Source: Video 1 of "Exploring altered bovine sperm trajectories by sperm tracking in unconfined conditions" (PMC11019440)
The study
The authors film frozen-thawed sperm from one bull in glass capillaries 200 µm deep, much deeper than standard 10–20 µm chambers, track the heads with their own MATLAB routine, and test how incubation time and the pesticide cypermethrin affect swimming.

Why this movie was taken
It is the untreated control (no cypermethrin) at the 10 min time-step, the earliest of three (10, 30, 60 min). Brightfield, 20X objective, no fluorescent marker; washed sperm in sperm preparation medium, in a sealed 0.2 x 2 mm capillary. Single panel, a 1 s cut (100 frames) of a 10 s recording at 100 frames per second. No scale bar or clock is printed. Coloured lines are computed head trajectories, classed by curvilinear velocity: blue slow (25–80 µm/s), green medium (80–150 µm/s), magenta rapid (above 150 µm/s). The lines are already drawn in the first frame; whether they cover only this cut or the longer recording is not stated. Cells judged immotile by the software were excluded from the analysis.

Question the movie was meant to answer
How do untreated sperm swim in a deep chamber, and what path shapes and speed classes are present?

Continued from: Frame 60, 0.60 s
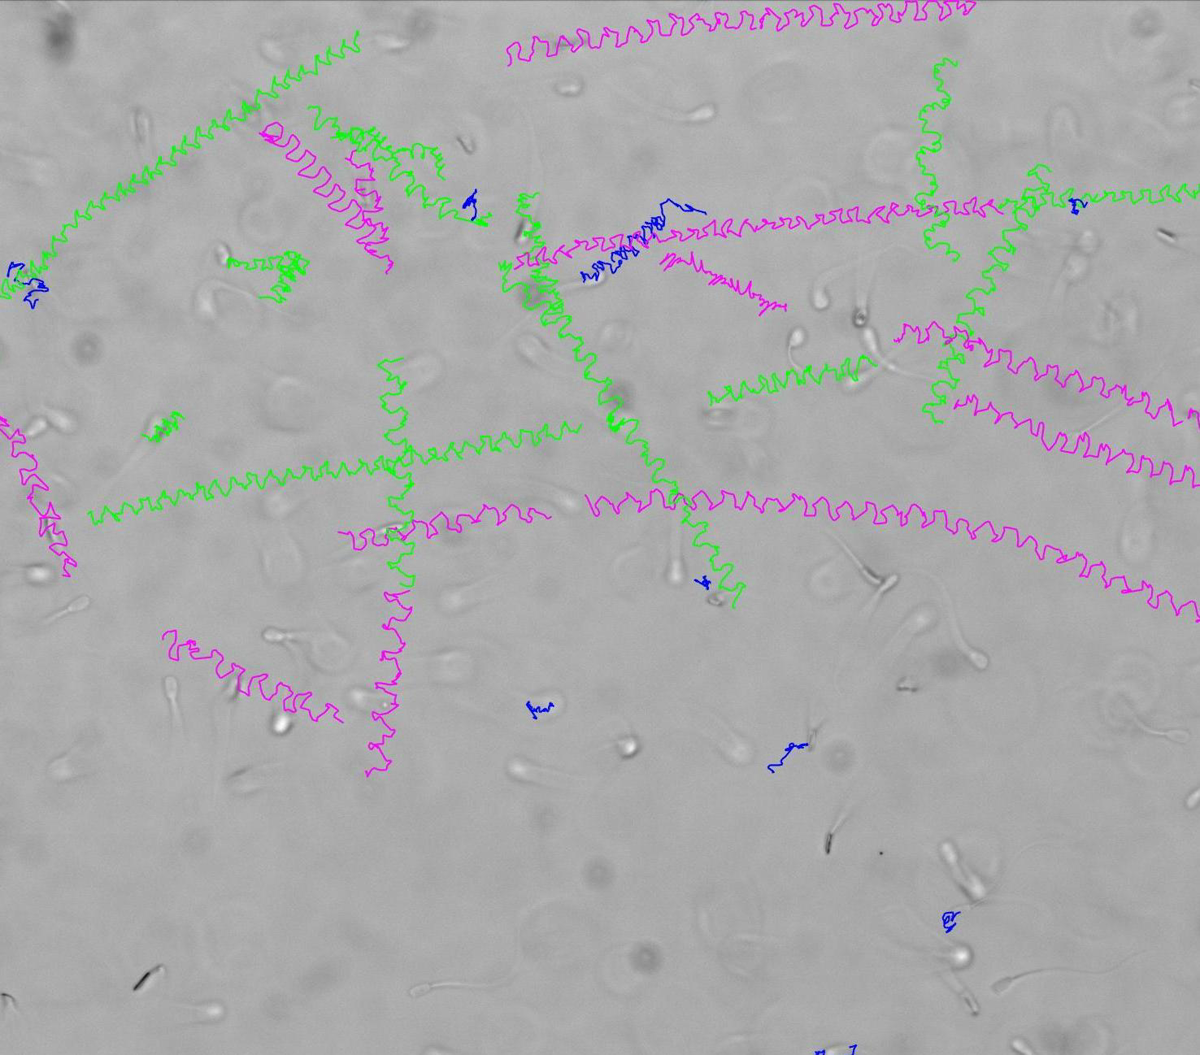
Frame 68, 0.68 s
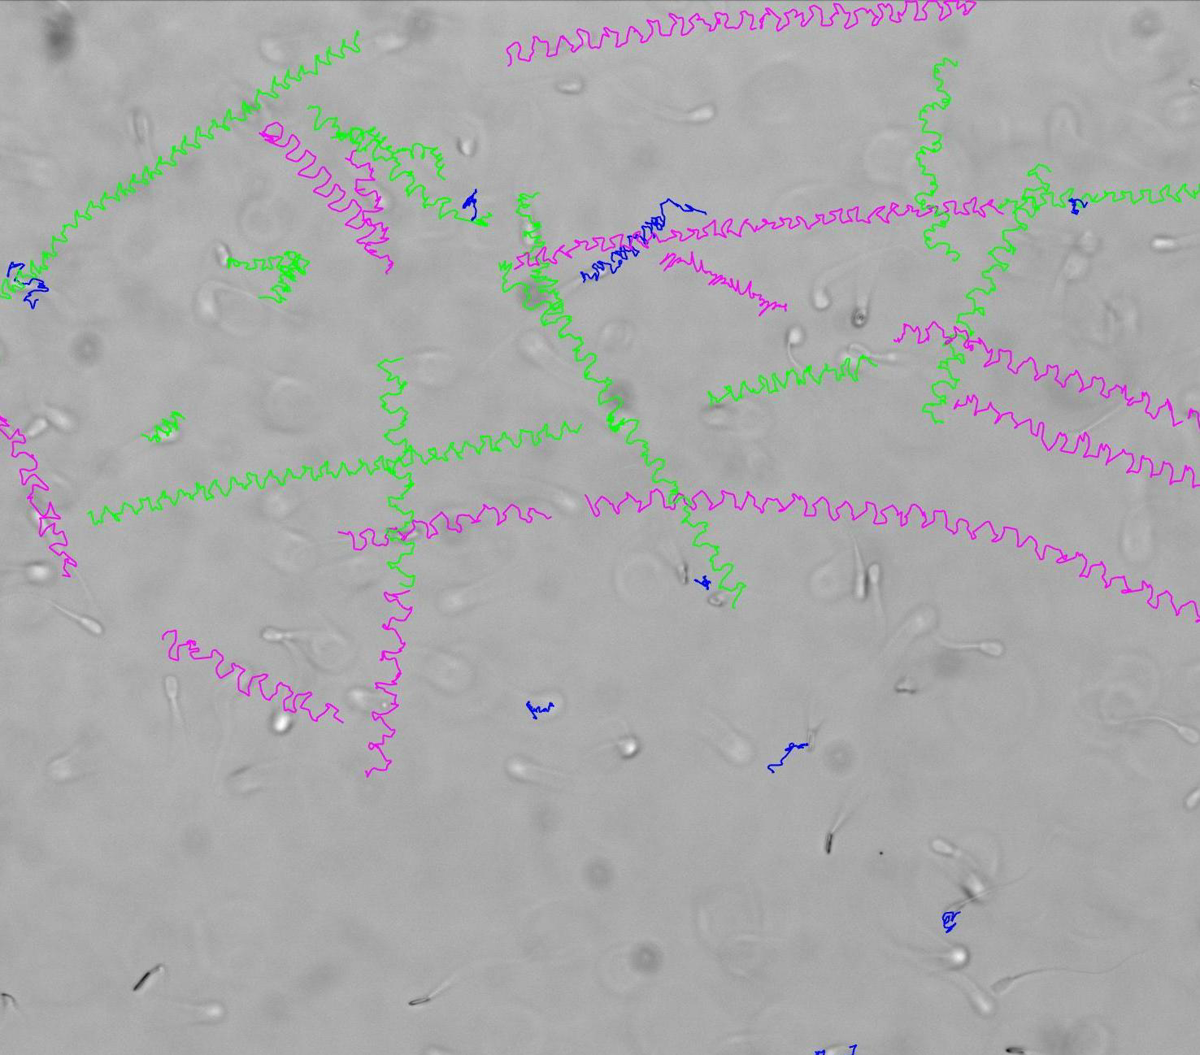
Two sperm now repeat nearly the same flip-and-pause cycle, which makes a link to a recurring flagellar beat more convincing. The sperm by the lower end of the central medium track is edge-on by 0.63 s, broad by 0.67 s and edge-on again at 0.68 s. With its turn at 0.58 s, that makes two successive gaps of about 0.05 s. The sperm near the bottom is edge-on around 0.62–0.64 s, broad by 0.66 s and edge-on again by 0.68 s. Its tail again looks straight when the head is edge-on and curved when broad, supporting whole-cell turning by rolling or rocking. Progress is easy to miss over such short spans: the bottom cell has moved about three head lengths since the start, while swinging back and forth on the way.

In the pair below the right-hand tracks, both heads swing from oblique to steep and now lie side by side, pointing opposite ways, so the cells are sliding past each other. One ends edge-on and the other broad, so they swing together while turning out of step. To their right, a sperm pivots from steep to nearly level. The two fixed edge-on heads remain unchanged.

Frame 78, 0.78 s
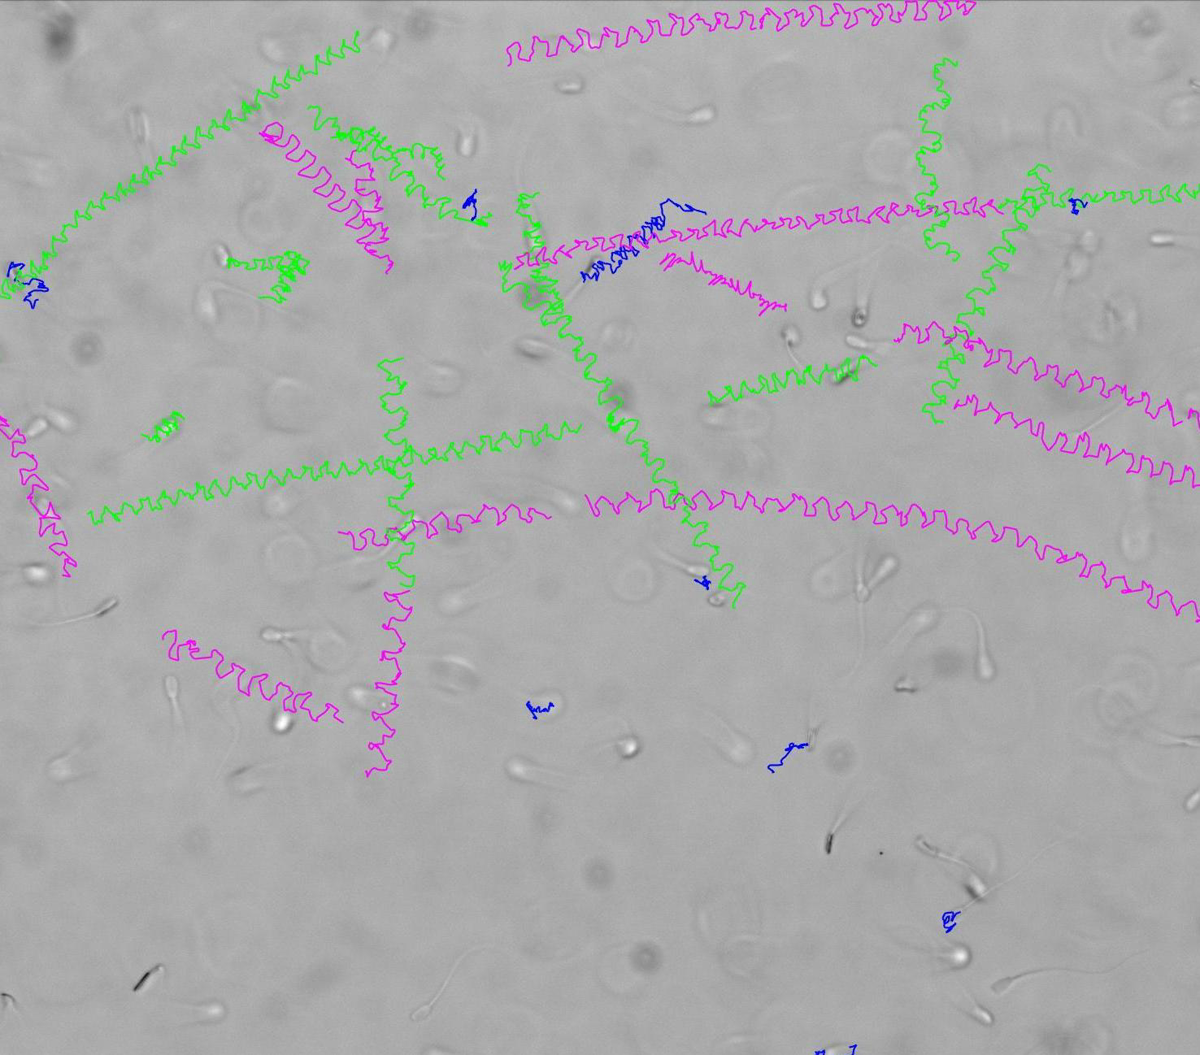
Flagellar strokes keep swinging and flipping the heads, but the regular cycle seen in two sperm does not hold. The sperm near the bottom, edge-on at 0.68 s, next looks clearly edge-on around 0.75 s and is broad with a curved tail by 0.78 s. The one by the lower end of the central medium track stays broad to 0.71 s and narrows only around 0.75–0.76 s. These gaps of about 0.07 s, against 0.05 s before, suggest variable stroke timing or a weaker rock between flips.

In the pair below the right-hand tracks, the heads slide past each other and open into a V by 0.78 s. The sperm swimming up now has its head beyond that of the one swimming down, so contact has not stopped either; they could also be crossing at slightly different depths. To their right, a sperm's tail rises into an arch as its head pivots from nearly level to steep with little travel, again showing head motion balancing the stroke. The two fixed edge-on heads remain unchanged.

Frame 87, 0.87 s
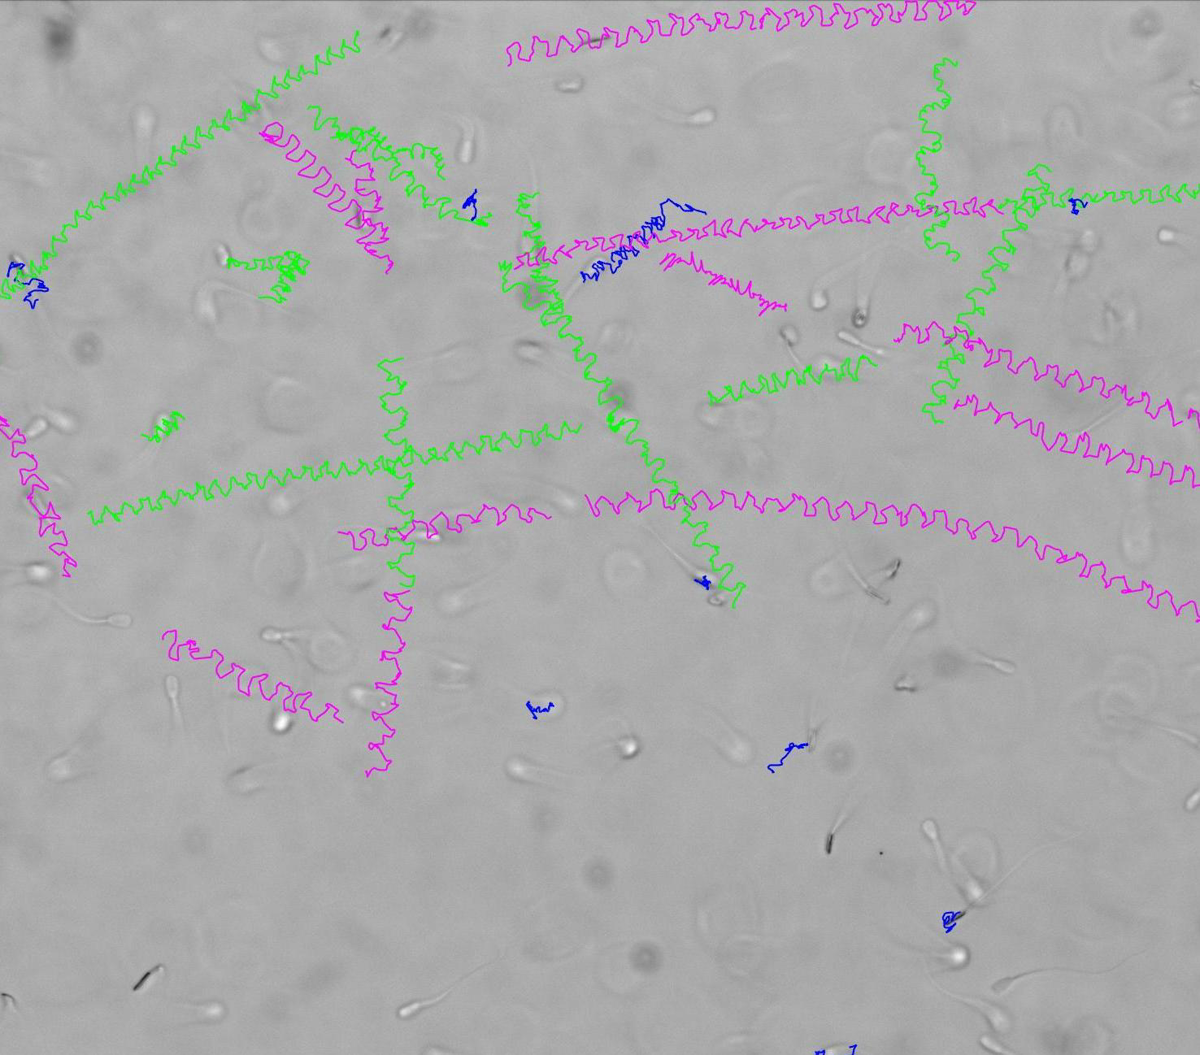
The flagella swing head and tail together through another full stroke, and most cells turn without clear progress. The sperm near the bottom is edge-on at 0.79 s, broad from about 0.82 to 0.84 s, narrow again by 0.85 s and broadening at 0.87 s. The gap of about 0.06 s returns it to its usual range, so the longer one before looks like beat-to-beat variation.

The sperm by the lower end of the central medium track is narrow and dark around 0.80–0.82 s, broad with a curved tail from 0.83 to 0.85 s, then narrow and dark with a straight tail by 0.87 s. This repeats the head–tail pairing expected if the whole cell turns, though rolling and rocking remain unresolved.

In the pair below the right-hand tracks, the V persists as the cells move apart. The lower, down-swimming head is edge-on at about 0.79 s and again near 0.87 s; the other is narrow at 0.80 s and from 0.84 to 0.87 s. Their turns overlap without matching exactly, as similar but independent rates could give. To their right, a sperm pivots from steep to nearly level as its tail arch is lost. The two fixed edge-on heads remain unchanged.

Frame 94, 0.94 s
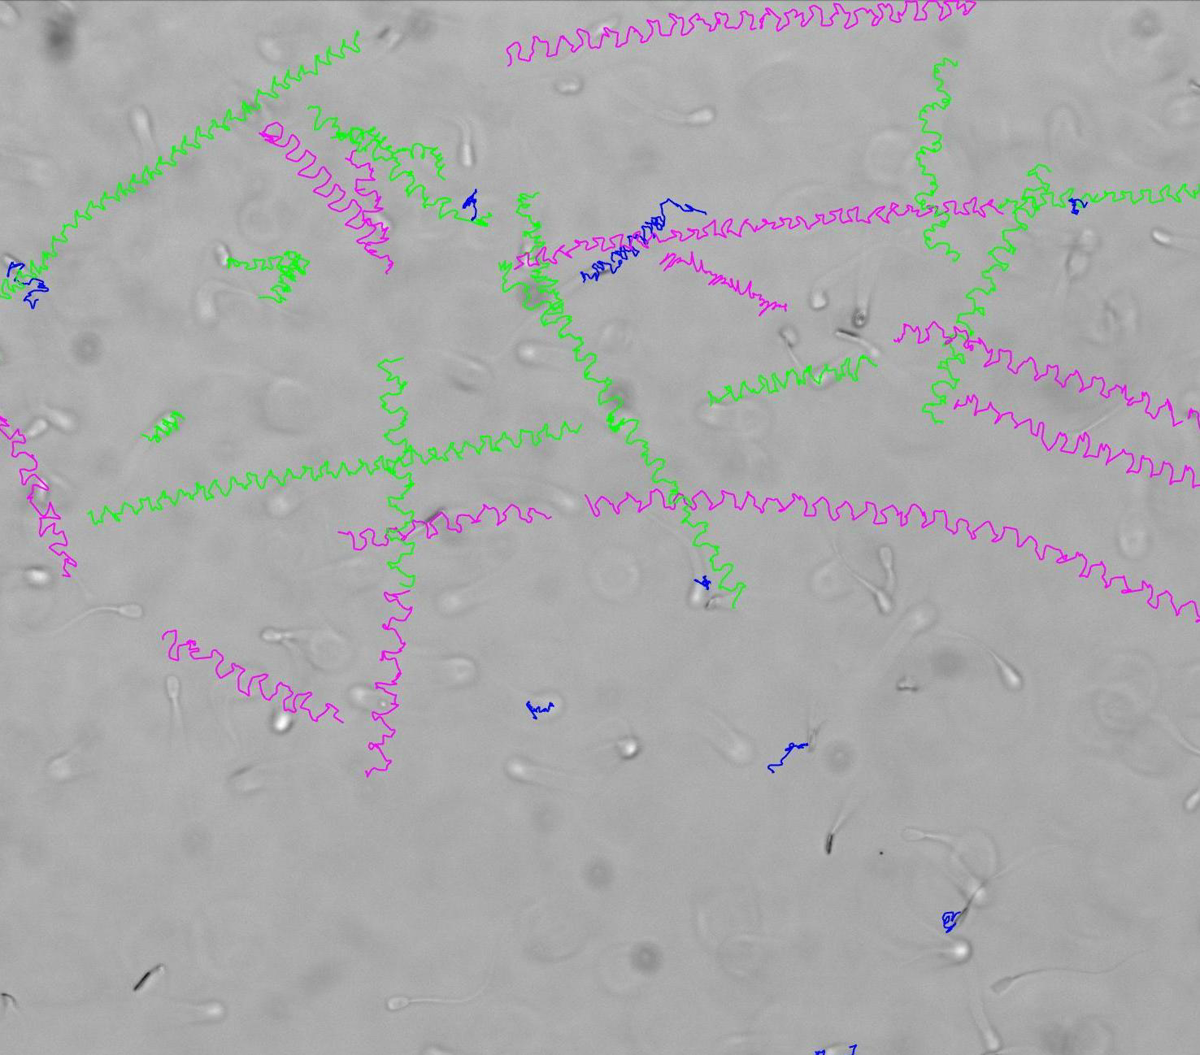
Several heads pass edge-on again about 0.06 s after their last turn. The sperm by the lower end of the central medium track is edge-on at 0.87 s, broad with a curved tail by 0.91 s, dark again at 0.93 s and pale at 0.94 s. The one near the bottom is narrow at 0.91 s, about 0.06 s after its last turn, and broad by 0.93 s. Both gain little in this short span, still fitting stroke-paced rolling or rocking.

The mid-left sperm turns edge-on again roughly five head lengths along its rapid track, its head lying along one of the drawn zigzags, so small gains per stroke do add up to progress. In the pair below the right-hand tracks, both heads narrow around 0.91 s and are broad by 0.94 s. Coupling is not needed to explain this, since drifting phases can realign by chance.

Lower right, a clustered sperm's head swings from steep to nearly level. It now lies about three head lengths farther out than at 0.49 s, with its tail drawn out behind it, so the cell is more probably swimming free of the cluster than held by its tail. The two fixed edge-on heads remain unchanged.

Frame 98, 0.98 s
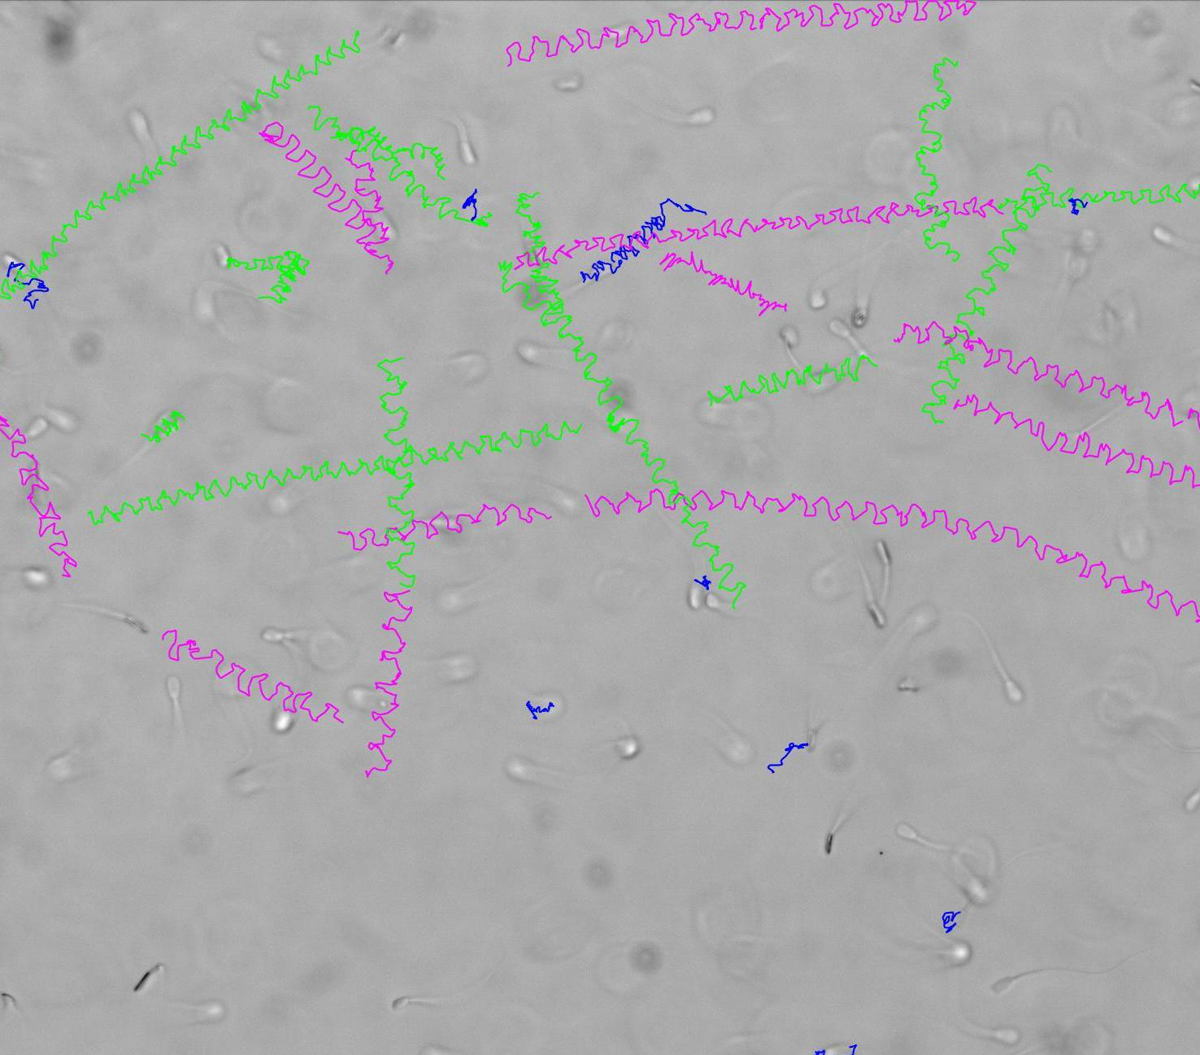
The flagella drive another round of flips that last only 0.01–0.02 s. In the pair below the right-hand tracks, both heads stay broad to 0.96 s, then narrow together and are edge-on with straighter tails by 0.98 s, about 0.07 s after their last shared turn. They now point away from each other and had also flipped together before they met, so similar rates are as good an explanation as loose coupling. The sperm near the bottom is edge-on at 0.96–0.97 s, close to its usual interval. By the lower end of the central medium track, a head is edge-on only around 0.97 s.

The mid-left sperm broadens but has covered less than half its rapid track, so that line probably extends beyond this 1 s cut. The two fixed edge-on heads remain unchanged. Across this untreated sample, beating is common but progress varies widely, and head profile alone still cannot separate rolling from rocking.

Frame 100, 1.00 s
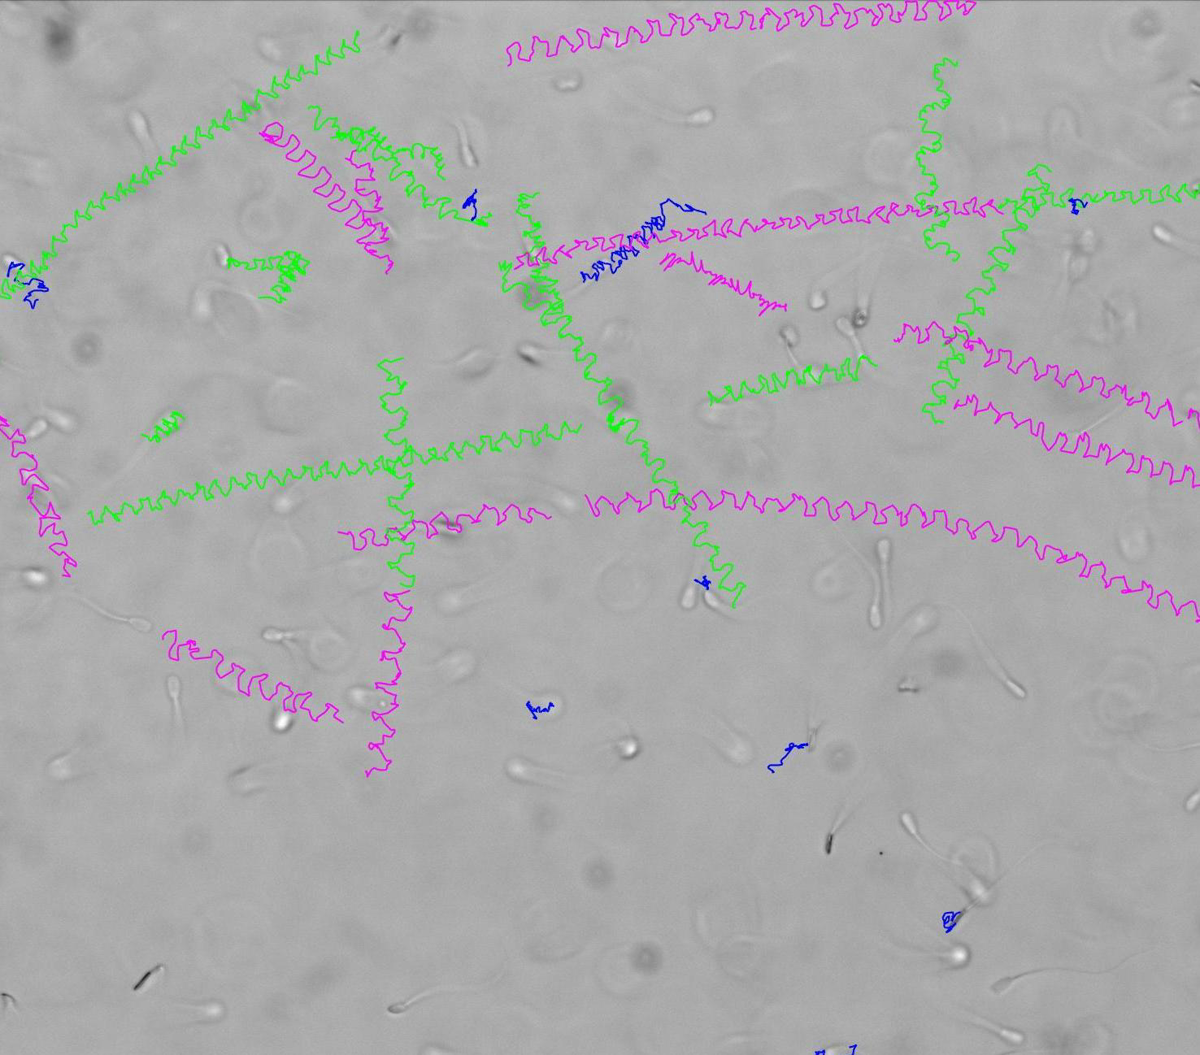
The flagella reach another turning point as the cut ends, with some sperm flipping toward edge-on while others flip away from it. The pair below the right-hand tracks, edge-on at 0.98 s, is broad in both cells by 0.99 s. The two have passed each other and point in opposite directions, so similar flip rates remain as good an explanation for their shared timing as coupling.

The sperm to their right does the reverse, its head narrowing as its curved tail becomes straight, again as expected if the whole cell turns. The mid-left sperm darkens to edge-on by 1.00 s, about 0.06 s after its previous turn and with little further advance. The bottom sperm flips at a similar pace, yet over the cut it has moved about four head lengths against the mid-left cell's six or more. Flip rate alone therefore does not set progress; stroke shape or swimming depth may matter too.

In the lower-right cluster, the sperm swings its head back from nearly level to steep, still well outside the cluster with its tail trailing, so it probably swims free. The two fixed edge-on heads remain unchanged throughout, consistent with immotility.

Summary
Beating flagella drive these bull sperm, swinging and turning their flat heads as they push forward. From 0.03 s onward, heads pass quickly through edge-on, usually every 0.05–0.08 s. Tails often look straight when heads are edge-on and curved when broad, so the whole cell probably turns, by rolling or rocking. In the sperm that enters from the left, the head swings side to side about 6 times per second and passes edge-on about 13 times, two flips per swing. That matches the two rolling events per cycle described in bull sperm (PMC6023239).

Over 1 s, small gains add up. The mid-left sperm moves six or more head lengths, reaching its rapid track by 0.26 s and covering about half by 1.00 s. The bottom sperm advances about four head lengths and the one right of the close pair nearly six. A sperm in the lower-right cluster moves about three head lengths outward from 0.49 to 1.00 s, so it is probably not tethered. Two edge-on heads never change, consistent with immotility.

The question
Partly answered. Slow, medium and rapid classes are all present at 0.00 s. Rapid and medium paths are mostly long zigzags, straight or gently curved, with some bends and reversals; all but one of the slow paths stay within about two head lengths. The 0.00, 0.26 and 1.00 s frames show the mid-left sperm joining its line, and at 0.94 s its head lies along a drawn zigzag. A sperm that entered from the left nears the start of another rapid line at 1.00 s, so the lines probably extend beyond this cut. Several progressive sperm carry no line, so class proportions cannot be read here. One focal plane cannot show vertical paths, and without a thin-chamber comparison the effect of depth is untested.

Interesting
1. Two sperm below the right-hand tracks approach head-on, meet at about 0.42 s, lie side by side by 0.68 s and have passed by 0.78 s. They flip together at times, but did so already at 0.03–0.15 s while several head lengths apart. Passing is fairly certain; similar flip rates explain the timing as well as fluid coupling. Compare flip phase against separation in many encounters and in randomly paired cells.

2. Flip intervals vary within a cell: the short-track sperm changes from 0.07 to 0.09–0.10 s, and the bottom sperm ranges from about 0.05 to 0.07 s. Beat timing may vary, or some rocks may stop before edge-on, as with the aborted rolls seen in mouse sperm (PMC4354980). Variation is fairly sure, cause unknown. Film faster with 3D holography, following head roll and tail together.

3. Flip rate does not track progress: the mid-left and bottom sperm both flip about every 0.06 s but travel different distances, and the left-entering sperm flips less often, about every 0.08 s, yet moves about six head lengths. Stroke shape may matter more than rate. This is tentative, from few cells. Measure beat frequency, tail waveform and 3D net speed in many free-swimming sperm.

